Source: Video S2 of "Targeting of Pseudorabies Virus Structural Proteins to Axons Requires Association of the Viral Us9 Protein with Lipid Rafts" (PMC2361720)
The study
The authors study how pseudorabies virus (PRV), an alpha herpesvirus, handles its structural proteins in neurons and neuron-like cells, and what the small viral membrane protein Us9 and lipid rafts have to do with it. They use rat PC12 cells, which take on many features of sympathetic neurons and grow neurites when treated with nerve growth factor.

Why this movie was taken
It is part of a live-imaging test of whether differentiated PC12 cells are a suitable model for studying Us9. The cell body and its neurites are filmed about 12 h after low-dose infection with PRV 368, a mutant that lacks Us9 and carries a GFP-tagged capsid protein. Green reports viral capsids. A virus with green capsids and intact Us9 was filmed separately for comparison. Single panel; each frame is a 2D confocal projection of about 15 optical sections 0.5 µm apart, stated as 6.88 s per frame, for about 12.5 min (clock printed in the frame). Scale bar 25 µm.

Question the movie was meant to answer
Where are the green capsids in a cell infected with virus lacking Us9, and do they move, and if so where and in which direction?

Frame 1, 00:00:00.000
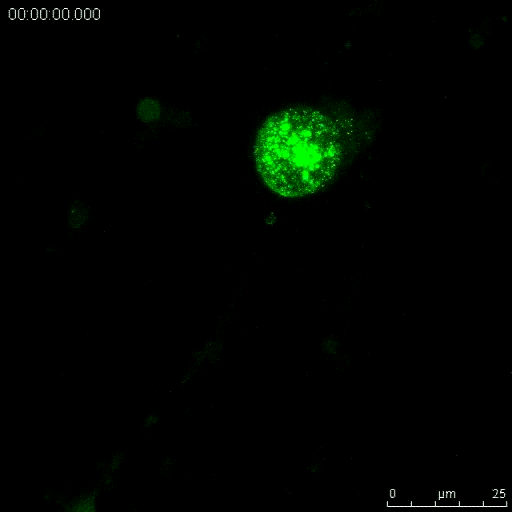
A neuron-like PC12 cell is making herpesvirus capsids, and some appear to lie outside the main capsid-filled body. In alpha herpesviruses generally, capsids assemble and package DNA in the nucleus, bud through the nuclear envelope, then gain tegument and a final envelope on Golgi- or endosome-derived membranes. Microtubule motors can then carry the particles to the cell surface or into neurites. Us9, a small protein of the viral envelope and cell membranes, is known from work in neurons to be needed for sorting particles into axons; in cultured neurons, no capsids of a PRV lacking Us9 could be detected in axons (PMC7010296). This virus lacks it, so the movie asks whether capsids still form, leave the nucleus and move, and whether any enter a neurite.

At about 12 h, GFP-capsid protein fills a rounded body roughly 18 µm across, with much dimmer material extending from one side. I read it provisionally as the nucleus with a cytoplasmic bulge, but it is as wide as a whole PC12 cell body can be, so its outer part may be cytoplasm. Its large bright masses may be assembly sites or aggregates of tagged capsid protein, which need not hold capsids (in herpes simplex, PMC3432071); the fine points fit single capsids or small groups. Separate puncta in the bulge suggest nuclear exit has already occurred. Opposite the bulge, a small speckled cluster lies about 5 µm beyond the nuclear edge, in line with a faint, thin process that is a possible neurite; a second, beaded one descends from the bulge. Motion cannot yet be judged.

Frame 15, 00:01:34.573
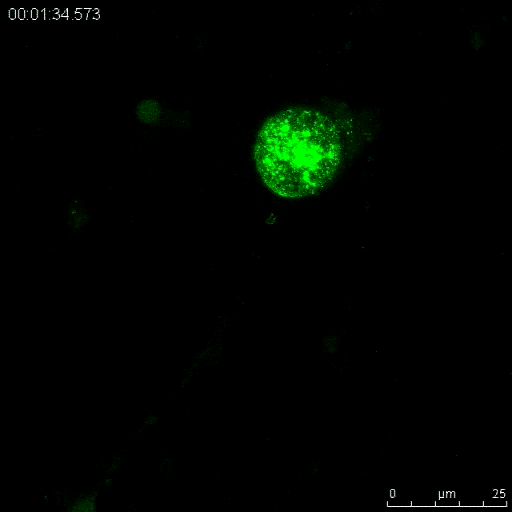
The nucleus keeps its large capsid-protein stores in place while the smaller particles around them shift. The main masses hold their positions and outlines for 95 s, which fits dense, slowly exchanging assembly sites or aggregates. One small mass beside the largest gradually lengthens toward the nuclear edge, perhaps as capsids gather or redistribute, though a turn within the projected depth could look similar. The fine points form a different pattern, so some capsids are probably mobile; in herpes simplex-infected nuclei, capsids move by restricted diffusion, more slowly within chromatin than outside it (PMC8673650). Individual points cannot be matched well enough here to give paths or directions.

In the cytoplasmic bulge, by contrast, the puncta beside the nucleus and the few near its outer part keep their places to within a few tenths of a micrometre, with no run outward. That stillness suggests anchoring, for example on membranes, rather than diffusion in open cytosol. The speckled cluster and the faint processes also stay put and show no convincing travelling capsid, but 95 s is too short to call entry blocked.

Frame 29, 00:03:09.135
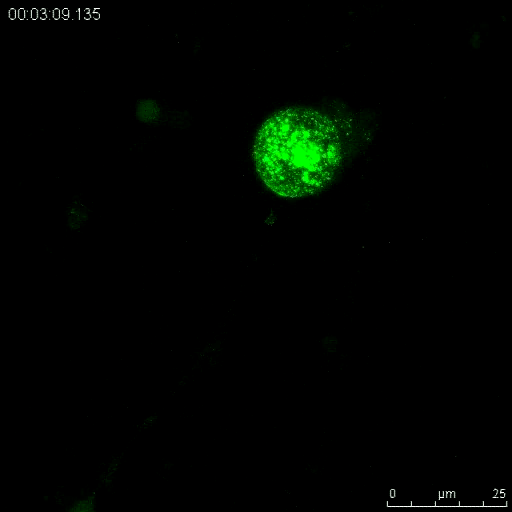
The cell shows its first particle with a readable path: one bright punctum moves away from the cell body toward the speckled cluster in line with the thin process. It appears in the gap beyond the nuclear edge at about 2:49, covers about 1.4 µm in 13 s and reaches the tip of the cluster by 3:02, roughly 0.1 µm/s. Such a slow, directed step fits a capsid carried haltingly along a process, although a particle outside the cell or drifting near its surface could look similar, and its origin is not seen. It is not followed beyond the cluster, so entry into the longer neurite remains undemonstrated.

The nucleus continues to hold most of the capsid protein, while its assembly masses are slowly remodelled. The largest mass keeps its position, but the smaller one beside it now ends in a curved tail toward the nuclear edge, and a mass near the cytoplasmic side stands out more clearly as a separate body. The tail persists, so a lasting redistribution of capsids or a slow turn fits better than flicker. In the cytoplasmic bulge, the puncta hold the same places as before; some may be waiting at Golgi-type membranes for envelopment, which is a guess without a membrane marker.

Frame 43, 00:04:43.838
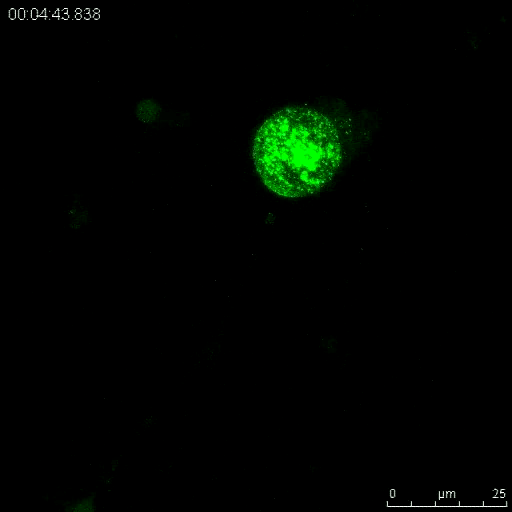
The nucleus keeps remodelling its capsid-protein stores without any visible net loss to the cytoplasm. The smaller mass beside the largest has gradually drawn into a rounded head with a curved tail, while the mass near the cytoplasmic side, which stood out as compact before, now looks looser and more broken up. Local gathering and dispersal of capsids could do this, but so could turning of the nuclear contents or a small change in the depth being imaged. Fine points still reshuffle around them and dot the nuclear edge.

One punctum appears just outside that edge at about 4:03 to 4:17 and then stays where it is. It has no track leading to it, so it may be a capsid newly arrived there or one that has come into the imaged depth, and it cannot be called nuclear exit. The particle that approached the speckled cluster merges with the cluster tip and is not seen to leave it. In the cytoplasmic bulge, puncta remain fixed near the nucleus, as if tethered, and fewer are clear farther out. The possible neurite dims by nearly half in this interval without any capsid travelling along it, though its weakening makes it a poorer test, and this cell alone cannot tie the result to missing Us9.

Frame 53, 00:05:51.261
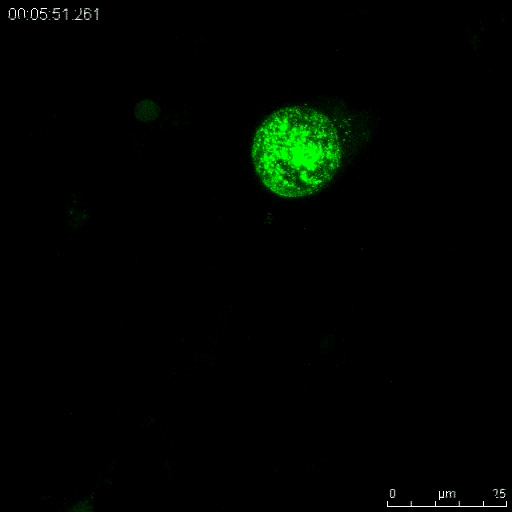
The cytoplasmic bulge gains a punctum beside the nucleus. At about 5:11 to 5:31 it becomes visible close to one of the older puncta, with no path leading to it, and then keeps its place, so the two form a pair. A capsid may have been released or delivered there between frames, but a particle already present could also have entered the imaged depth. The second reading is serious, because the faint processes and the speckled cluster, which probably lie low near the substrate, lose nearly half their signal while the outer part of the nucleus brightens slightly. Bleaching alone would dim both, so the imaged slice is probably shifting upward through the cell.

The nucleus still holds nearly all the capsid protein. The largest mass stays in place, while the smaller one beside it, a rounded head with a tail a minute ago, is now a more continuous, comma-shaped body. On the side away from the cytoplasm, patches look somewhat more clumped and dark gaps separate them from the comma. Capsids and unassembled protein may be moving between packed sites, or another level of the nucleus may be coming into view; a steady outline does not exclude turning in so round a body. The punctum at the nuclear edge and the other cytoplasmic puncta hold their places, and no outward transport is visible.

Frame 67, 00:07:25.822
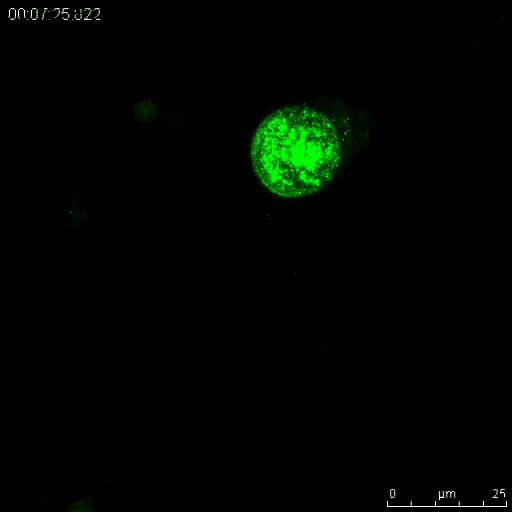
The nucleus shows more discrete capsid-protein bodies while still retaining nearly all the protein, but a change of imaged depth probably contributes. On the side away from the cytoplasm, the loose patches draw together within about half a minute into a compact mass that then persists, with a short strand beside it and wider dark gaps around it. The comma-shaped body stretches and becomes uneven, while the largest mass stays put. Capsids may be joining or rearranging within an assembly site. However, the possible neurite, the speckled cluster and other faint patches dim in place over the same interval, while the nucleus becomes slightly brighter and wider. Bleaching would not do both; a slice moving upward through a round cell would, and it could also bring a mass into view that was already there.

The punctum at the nuclear edge is still there after about three minutes, again favouring a docked or confined particle over active exit. The pair beside the nucleus and the other cytoplasmic puncta hold the same places. The possible neurite is now too faint to test for capsids, so the absence of a travelling particle here carries little weight.

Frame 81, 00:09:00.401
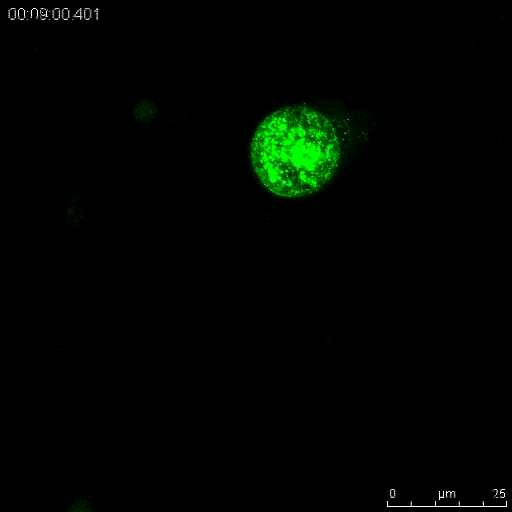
The nucleus still holds its capsid protein in discrete bodies without visibly exporting it. On the side away from the cytoplasm, the mass that appeared earlier becomes denser and more rounded, while the short strand beside it loosens into small patches. The comma-shaped body gradually loses its continuity, leaving a compact head with a thinner, more broken tail. Thickening and fragmentation a few micrometres apart, beside a largest mass that stays put, could mean local exchange of capsids and capsid protein between packed sites and their surroundings. Tilting, or a slice that has moved to a higher level of the nucleus, explains them about as well, because the low-lying cluster and processes are now almost lost while the nuclear signal is at its highest so far.

In the cytoplasmic bulge, the pair of puncta beside the nucleus keeps almost the same position over 95 s, strengthening the case for tethering or confinement, perhaps on membranes. Puncta near the outer bulge also keep the places they have held from the start, so they show no outward delivery. The punctum at the nuclear edge also remains after more than four minutes. The possible neurite is essentially out of view, so entry can neither be seen nor excluded.

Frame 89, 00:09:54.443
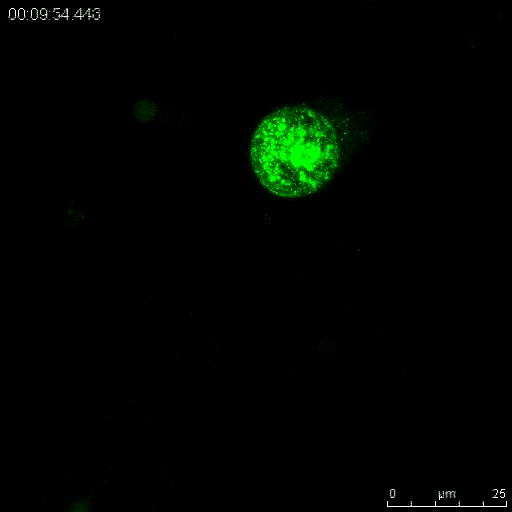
The nucleus appears to loosen the capsid-protein store that had gathered, but the view is changing level at the same time. The mass on the side away from the cytoplasm stays compact for about half a minute, then shrinks into a smaller core with scattered patches, and the comma-shaped body regains a more continuous tail. Meanwhile the speckled cluster beyond the nucleus, opposite the bulge, comes back into view with its specks in the same area as at the start, and the outer nucleus dims. Signal that returns cannot have been lost to bleaching, so the slice is probably moving back down. The mass may therefore be leaving the imaged slice rather than dispersing, although capsids and unassembled protein joining and leaving it remain possible. The largest mass holds its place.

In the cytoplasmic bulge, the pair of puncta stays beside the nucleus for another 54 s, again fitting tethering or confinement. The returning cluster lies in line with the thin process and could be a swelling on it or material beside it; none of its specks moves off along a path. Neither outward transport nor neurite entry is visible.

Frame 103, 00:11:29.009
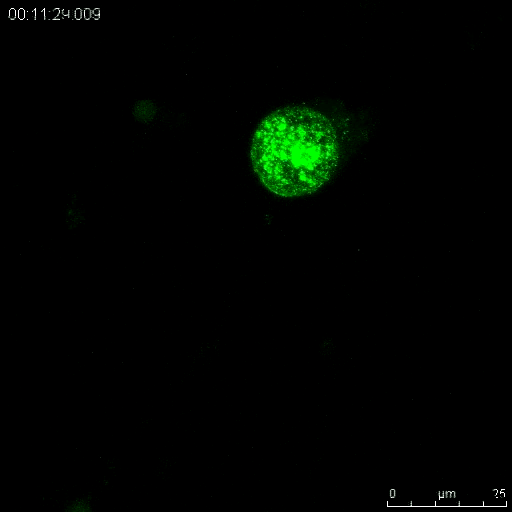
The nucleus loses one capsid-protein store from view while others near its edge become more compact, without visible net export. On the side away from the cytoplasm, the core left from the earlier gathering gradually breaks into loose patches over 95 s. Several micrometres away on the same side, patches draw into separate rounded bodies near the nuclear edge. The comma-shaped body loses most of its tail again but keeps its head, and the largest mass stays put. Local joining and leaving of capsids and unassembled protein may contribute, but the speckled cluster and the possible neurite keep regaining signal while the outer nucleus dims, so the slice is probably still sinking. That alone could bring some bodies into view as others fade.

In the cytoplasmic bulge, puncta remain beside the nucleus with only small shifts, again suggesting confinement; the punctum that was the later arrival of the pair edges about 0.3 µm and weakens by the end. Those farther out are faint and form no track. The specks beyond the nucleus stay in place, either held in a thin process or lying outside the cell. After eleven and a half minutes, no capsid has been followed into the longer neurite.

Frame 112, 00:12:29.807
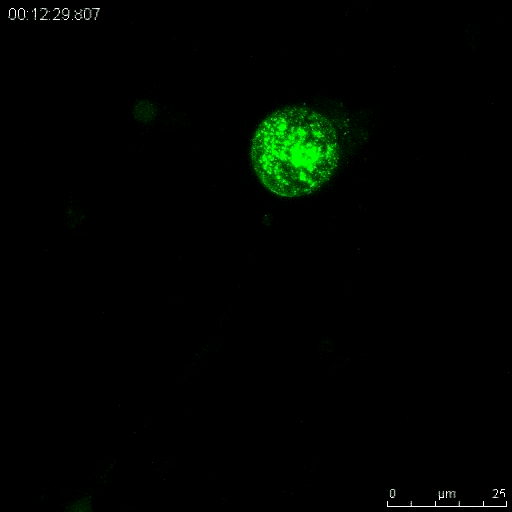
The cytoplasmic bulge loses one punctum from view: the one that appeared beside the nucleus at about 5:11 to 5:31 fades out at about 11:35 to 11:42, with no path leading away. It may have moved off between frames, but its loss comes as the low-lying cluster and processes partly regain signal, just as its arrival came while they dimmed, so a particle passing through the imaged depth is the simpler reading. The other puncta stay near the nucleus in their old places, and a punctum still sits at the nuclear edge.

In the nucleus, over 61 s, the rounded bodies near the edge away from the cytoplasm loosen into patches, leaving one compact body, while a store between the largest mass and the nuclear edge fills out. The comma-shaped body regains its tail within about half a minute, along nearly the same line as before. This repeated return fits a lasting body tilting or moving through the slice, or capsids refilling the same gap in the chromatin. Across 12.5 minutes, this cell without Us9 forms capsid-protein assemblies and probably releases some capsids into its cytoplasm. One particle moved 1.4 µm outward to the speckled cluster, and none was followed into the longer neurite, which was in view for only part of the time. Whether Us9 loss causes this needs the comparison virus and more cells.

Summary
This neuron-like cell is in the productive stage of herpesvirus infection: it makes and stores capsid protein, probably in its nucleus, and a few particles have probably reached the cytoplasm. In alpha herpesviruses generally, capsids assemble in the nucleus, cross its envelope, acquire a final envelope in the cytoplasm and are carried along microtubules. At 0:00, GFP-capsid protein already fills large assemblies and many fine points in an 18 µm rounded body, while puncta lie in a dim bulge beside it. Over 12.5 min the largest assembly stays put. A smaller one grows a curved tail by 3:09, then loses and regains continuity; loose patches form a compact mass by 7:25 that is gone by 11:29. Fine points rearrange faster, as a mobile pool would. Most bulge puncta stay fixed to within a few tenths of a micrometre. Between 2:49 and 3:02 one particle moves about 1.4 µm outward, from just beyond the rounded body to a speckled cluster in line with a thin process. No net export is obvious.

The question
The movie answers partly. Nearly all GFP-capsid signal is in the rounded body, presumably the nucleus, although it is as wide as a whole PC12 cell body can be. A few puncta lie in the bulge (0:00, 3:09, 12:29) and are nearly motionless. One particle moves outward over a short distance at about 0.1 µm/s (2:49 to 3:02); none is followed along the longer neurites. The comparison cell with intact Us9 (Video S1) has puncta throughout its neurites, with outward tracks visible at nearly the same frame interval, so this cell fits a neurite-sorting defect without Us9 but does not prove one. Its processes are faint from the start, almost out of view from about 6:00 to 9:00 and only partly back later, so the test is mainly good for the first five minutes. Only one cell is shown, and with about 6.8 s between projections a fast capsid could be missed. Many cells of both viruses, with neurites kept in focus, are needed.

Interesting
First, the imaged slice seems to shift in depth. The cluster and processes fade until about 9:00 and then partly return, while the nucleus brightens and widens, then shrinks. The compact nuclear mass and one bulge punctum (visible from about 5:20 to 11:35) come and go with this shift, so gathering and dispersal of capsids is not established. I am fairly sure of the shift, less so that it explains every change. Full 3D stacks with a chromatin label would separate these.

Second, the particle at 2:49 may be a capsid delivered into a proximal process without Us9, or a particle outside the cell. Confidence is good that it moves, low about where it lies. A membrane label and faster tracking would test this.

Third, the bulge puncta barely move, and one at the nuclear edge holds its place from about 4:10 to 12:29. They may be docked on membranes or waiting for envelopment; other work finds assembly and sorting defects in the cytoplasm of neurons infected with PRV lacking Us9 (PMC9866217). I am confident of the confinement, not of its cause. Golgi, endosome and viral envelope markers would help.

